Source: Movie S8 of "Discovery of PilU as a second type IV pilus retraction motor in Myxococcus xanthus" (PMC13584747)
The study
M. xanthus cells move on surfaces by A-motility (gliding) and by S-motility, which uses type IV pili that extend and retract. The authors study pilU (MXAN_1995), which encodes an ATPase related to the pilus retraction motor PilT, using deletion mutants, protein localisation and motility assays with and without calcium.

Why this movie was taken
It belongs to a set comparing the parent strain and ΔpilA, ΔpilT and ΔpilU mutants, each with and without 2 mM CaCl2. This one is ΔpilU without added CaCl2, in a background lacking A-motility (parent DK1217, aglQ1). Cells were spotted on a 0.5% agar pad with 0.5% CTT and kept at 33°C for 1 h before imaging. Single panel, transmitted light (the frame label reads IX-PH3, apparently phase contrast), 60× objective, no fluorescent marker; the rods are bacteria. Stated timing is 30 min at 16 s intervals; the small printed clock appears to run from under 20 s to about 33 min. Scale bar 20 µm.

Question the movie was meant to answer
Without added calcium, do individual ΔpilU cells change position, and if so how many, how often and how far?

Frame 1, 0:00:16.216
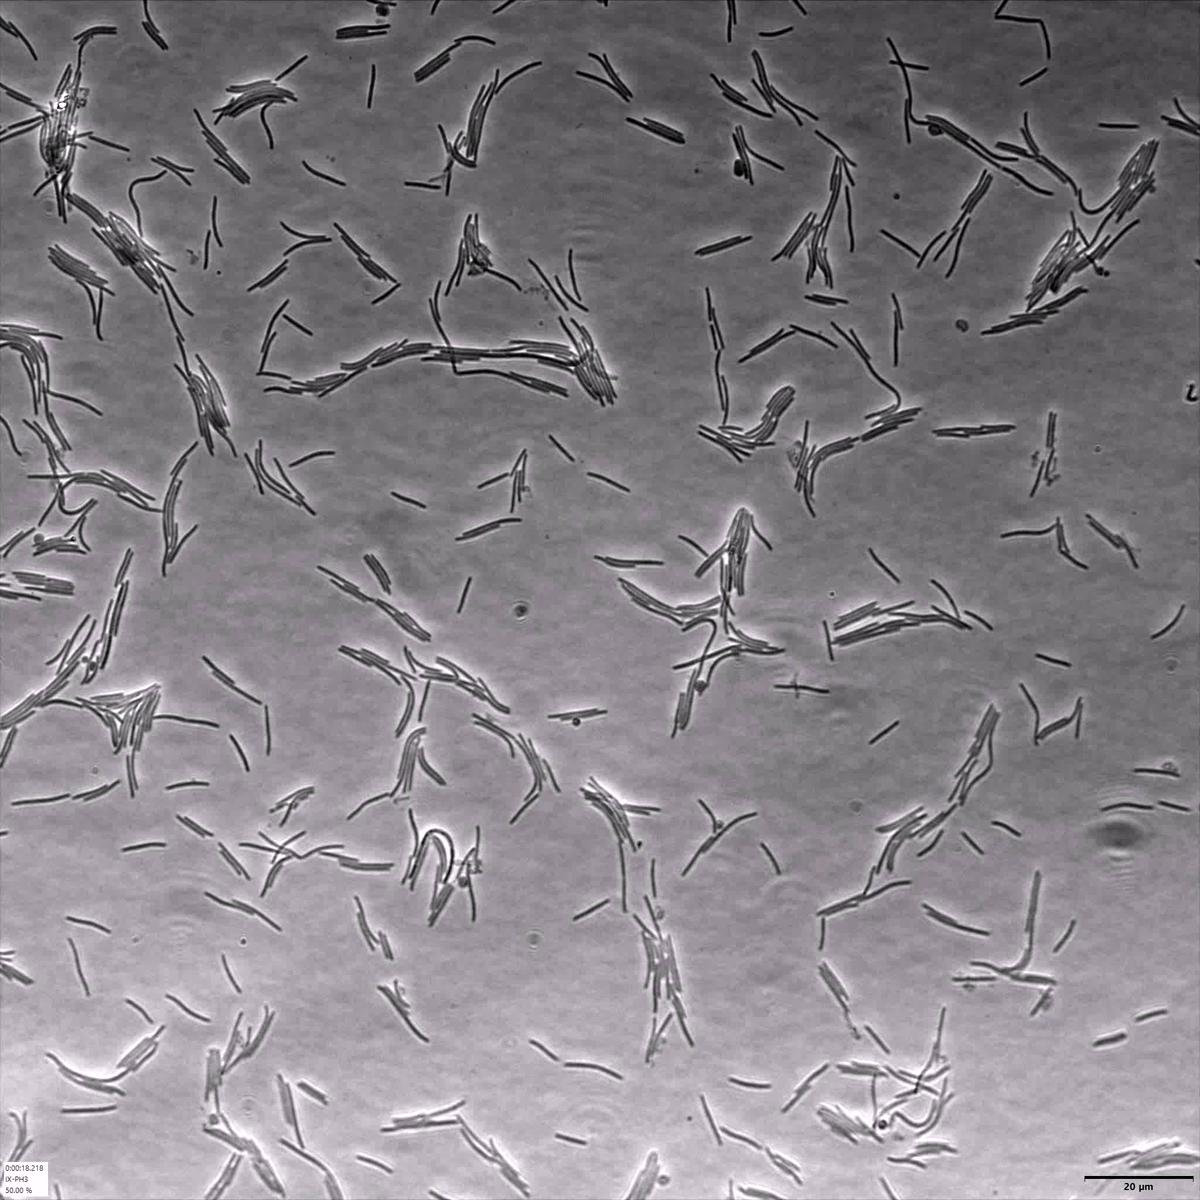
These are rod-shaped Myxococcus xanthus cells on nutrient agar, and the aglQ1 mutation has removed the motor that drives gliding. Type IV pili should therefore be their only active means of moving. In M. xanthus, PilB powers the assembly of PilA pilins into fibres at the leading pole, the fibres attach to the surface or to exopolysaccharide on neighbours, and PilT powers the retraction that pulls the cell forward. Reversals swap the active pole. PilU resembles PilT, and in some other bacteria it assists PilT-driven retraction. The test here is whether cells lacking PilU, but with PilT intact, still reposition without added calcium.

After an hour on the pad, the cells are scattered as single rods, mostly about 6–9 µm long, among side-by-side bundles and end-to-end chains. Some bundles curve sharply, showing that the rods are flexible. Matrix or pilus adhesion probably helps hold the groups together, but settling with the drop and incomplete separation after division could also produce them, so grouping alone does not prove motility. The pili are not resolved here, and one frame cannot show displacement. The isolated rods offer the cleanest test, because bundled cells can be pushed or dragged by neighbours and slow growth can shift their poles.

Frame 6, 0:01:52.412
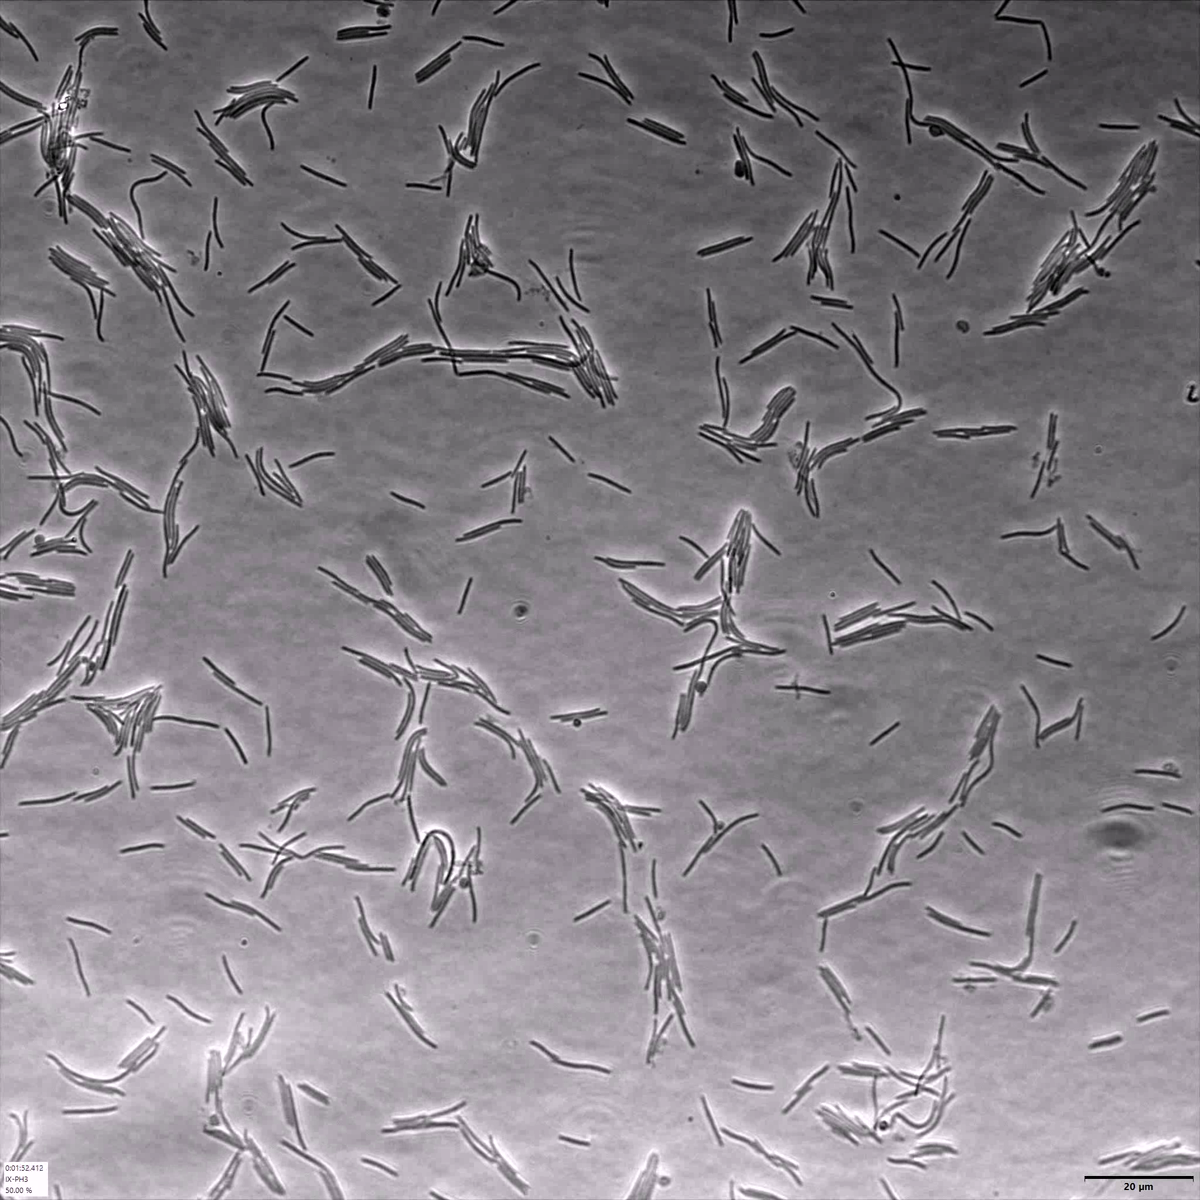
A minority of ΔpilU cells repositions within about a minute and a half, so losing PilU has not abolished movement without added calcium. One isolated rod, lying end-on to a short chain, advances about 3 µm along its long axis toward that chain, while a nearby rod brings one pole closer to the tip of another chain. A rod above the hairpin-shaped group also shifts lengthwise and nearly closes the gap to the cells ahead. Elsewhere contacts open: an end-to-end pair separates, and cells bridging two bundles withdraw.

Most cells barely move, and the movers travel in different directions past stationary neighbours, which argues against drift. Lengthwise movement fits a polar pilus pulling on a neighbour or its matrix, probably retracted by PilT, but the fibres are unseen. Growth, or relaxation of bent and adhering cells, could explain some small shifts. Steps remain below one cell length, and no sustained runs are visible yet.

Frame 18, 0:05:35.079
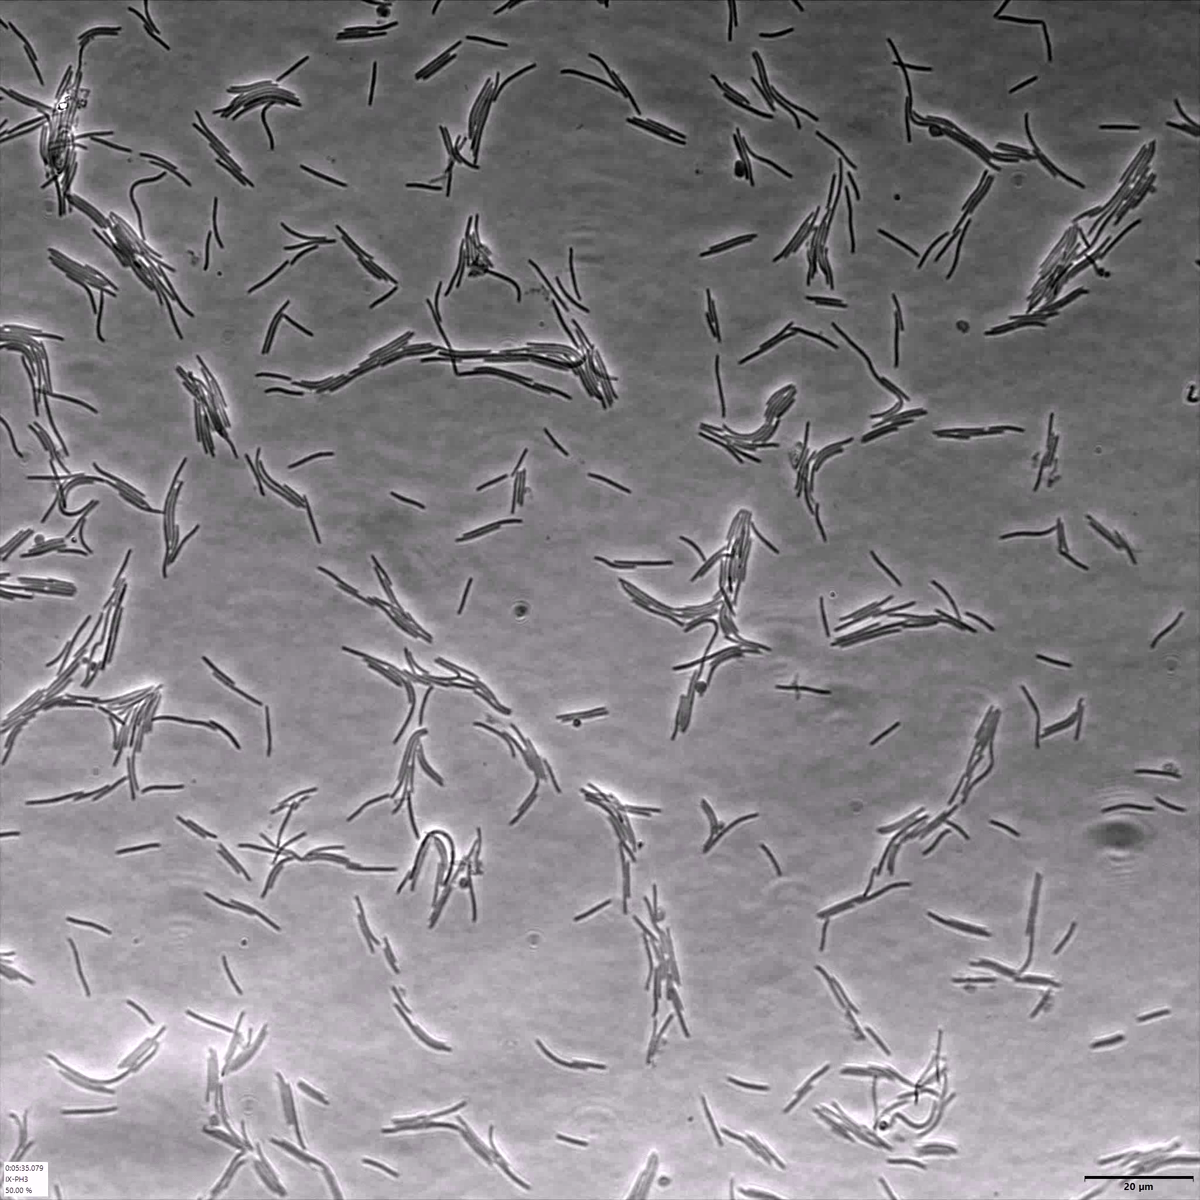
ΔpilU cells keep making short, intermittent movements, mostly within or beside groups, while most isolated rods stay put. The clearest single-cell advance occurs late in the interval: a free rod slides about 4 µm along its axis and joins a nearby upright bundle. Another rod earlier closes a narrow gap to a chain and lines up with its tip. Contacts also open: one rod withdraws from the tip of a pair, and a chain linking two bundles parts. Elsewhere, a cell slides lengthwise out of a small bundle by most of a cell length.

Growth is now a poor explanation, because M. xanthus doubles over hours and would lengthen by only a small fraction of a micrometre here. PilT-driven retraction of pili attached to neighbours or matrix probably supplies the force, which would suit the preference for groups, although elastic or adhesive tension could still separate bundled cells. Movement without PilU is therefore real but sporadic, and parent cells would be needed to judge any deficit.

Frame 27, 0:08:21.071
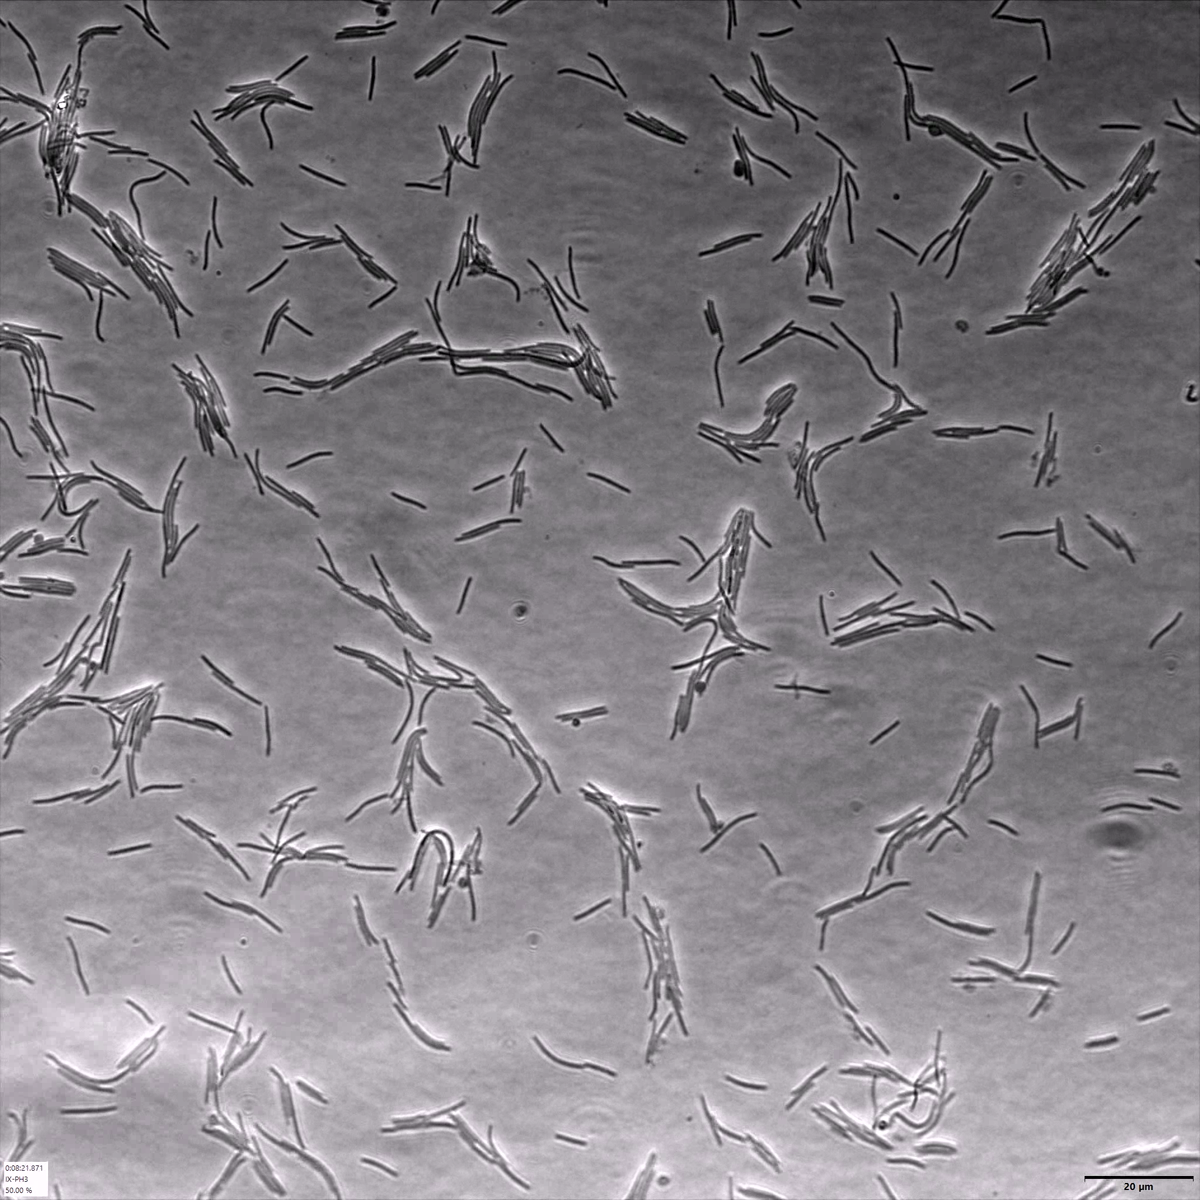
ΔpilU cells keep exchanging contacts through short lengthwise moves, and the longest step now reaches about one cell length. The rod at the tip of a diagonal chain breaks away, crosses a narrow gap and joins the neighbouring chain, about 7–8 µm in total. Other rods slide into gaps, linking two bundles beside the branched group and two segments of a long, thin chain. A free rod advances about 2 µm to touch the pair ahead.

Some cells move the opposite way: a protruding rod slips back several micrometres along its bundle, and a bridge into a large bundle opens. Leaving one chain for another is hard to explain by growth or elastic recoil. A pilus attached to the new neighbour and retracted, probably by PilT, fits better, though a push from behind remains possible.

Most isolated rods stay put or shift by less than 2 µm, so activity remains sporadic and concentrated where neighbours are within reach.

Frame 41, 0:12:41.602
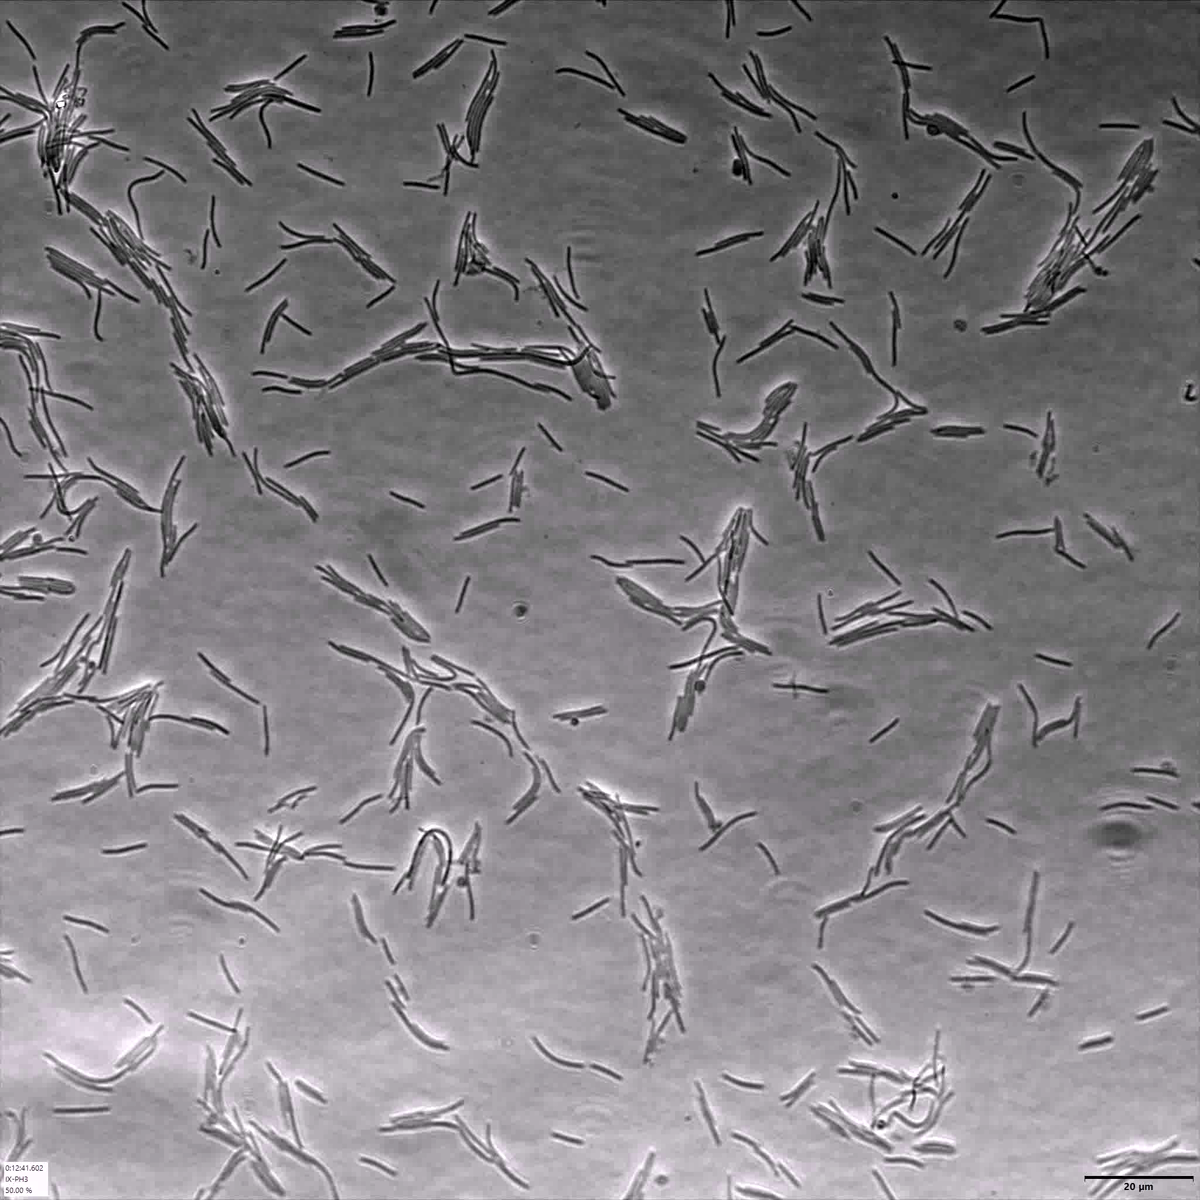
ΔpilU cells go on trading contacts over these four minutes, through lengthwise moves of a few micrometres. Cells close the gap between two large, roughly aligned bundles, joining them into one streak by mid-interval. The rod that crossed between chains keeps sliding alongside its new neighbours, about 5 µm further, until it lies within their bundle. At the end of a short chain a contact breaks: the end rod advances only about 1 µm toward the neighbouring upright bundle, while the cells behind it draw back about 2 µm the other way. The two sides pulling apart is not what a push would do; it fits pili pulling at opposite ends, probably retracted by PilT, or release of adhesive tension. The fibres are unseen.

Elsewhere, a protruding rod slides back into its bundle by about 4 µm. A thin chain parts as one rod slips alongside the cells next to it, and a bridging rod withdraws from a small group into the star-shaped cluster. Links form and break side by side, giving local rearrangement without spreading.

Most isolated rods show only a tiny shift shared across the field, so they did not move actively. They probably lack a neighbour or matrix within pilus reach.

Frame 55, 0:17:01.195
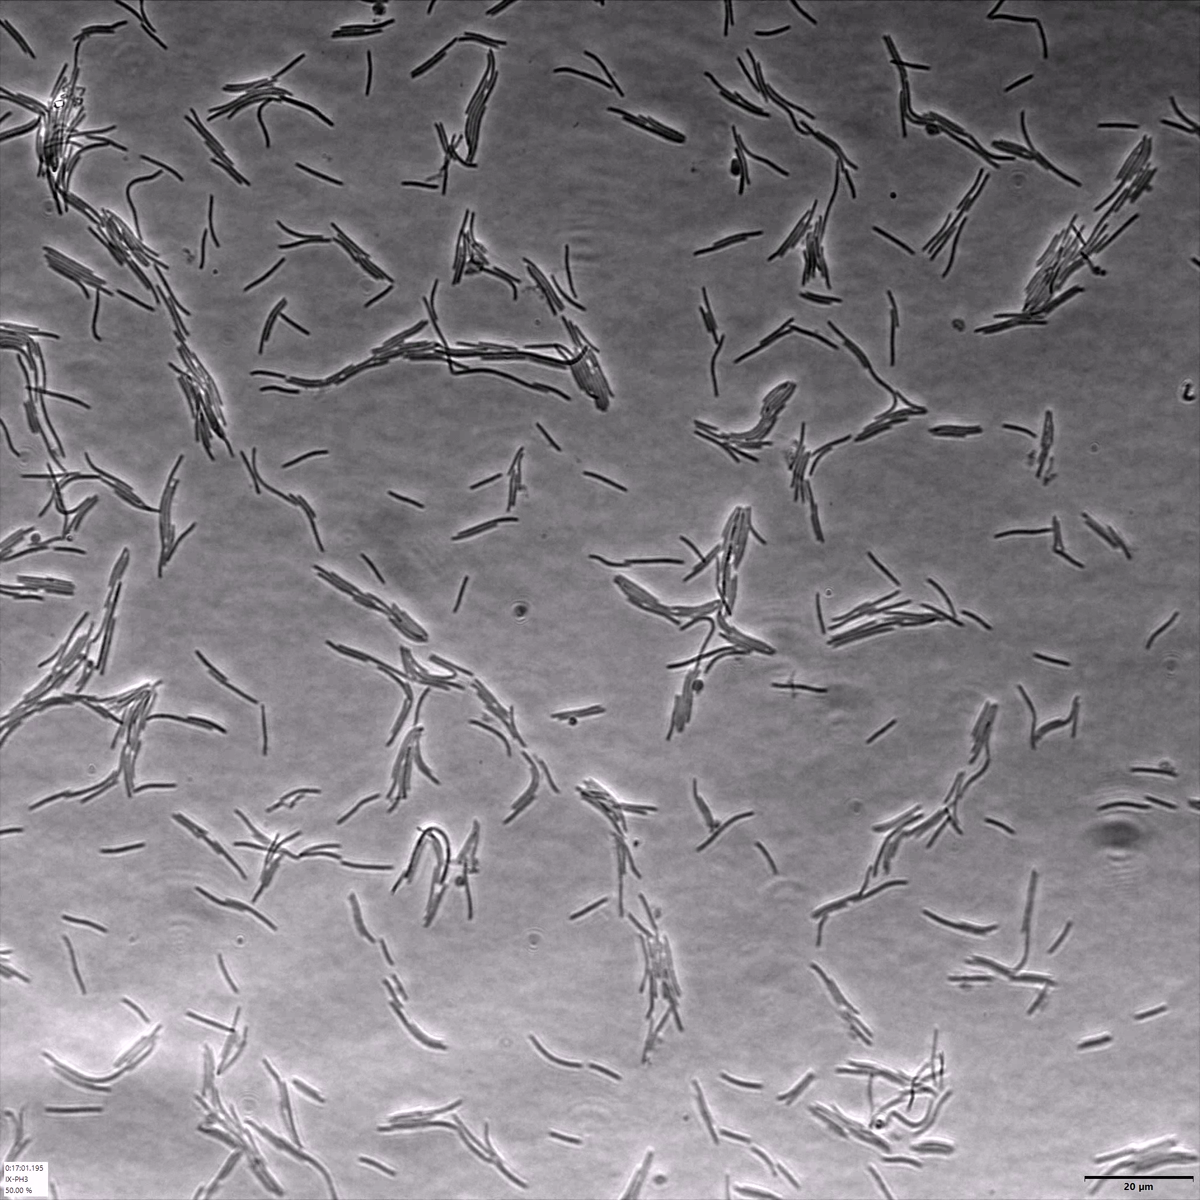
ΔpilU cells keep sliding lengthwise out of groups, and some advances are now sustained over minutes. The rod at the free end of a short bundle beyond the long streak moves about 6 µm toward the next bundle, a little in nearly every frame and not in one jump. It follows the line taken earlier by the rod that crossed there, and the gap ahead narrows to roughly 3 µm. Beside the streak, another rod breaks away from the end of its bundle and slides almost 4 µm across bare agar toward the streak, leaving an open gap behind it. At 1–2 µm per minute these advances are far slower than single pilus retractions in other bacteria (1–2 µm per second in gonococci, PMC3691265), so they probably reflect weak or repeated PilT-powered pulls against drag and cell adhesion.

In another group, a rod at the edge extends about 4 µm onto bare agar, so a visible neighbour close ahead is not essential; unseen matrix could anchor pili. Cells behind could push that rod, but not the one that has already parted from its bundle. Near the large slanted bundle a bridging contact opens, while elsewhere neighbouring chains join. Most isolated rods still do not move, so motility stays sporadic and local.

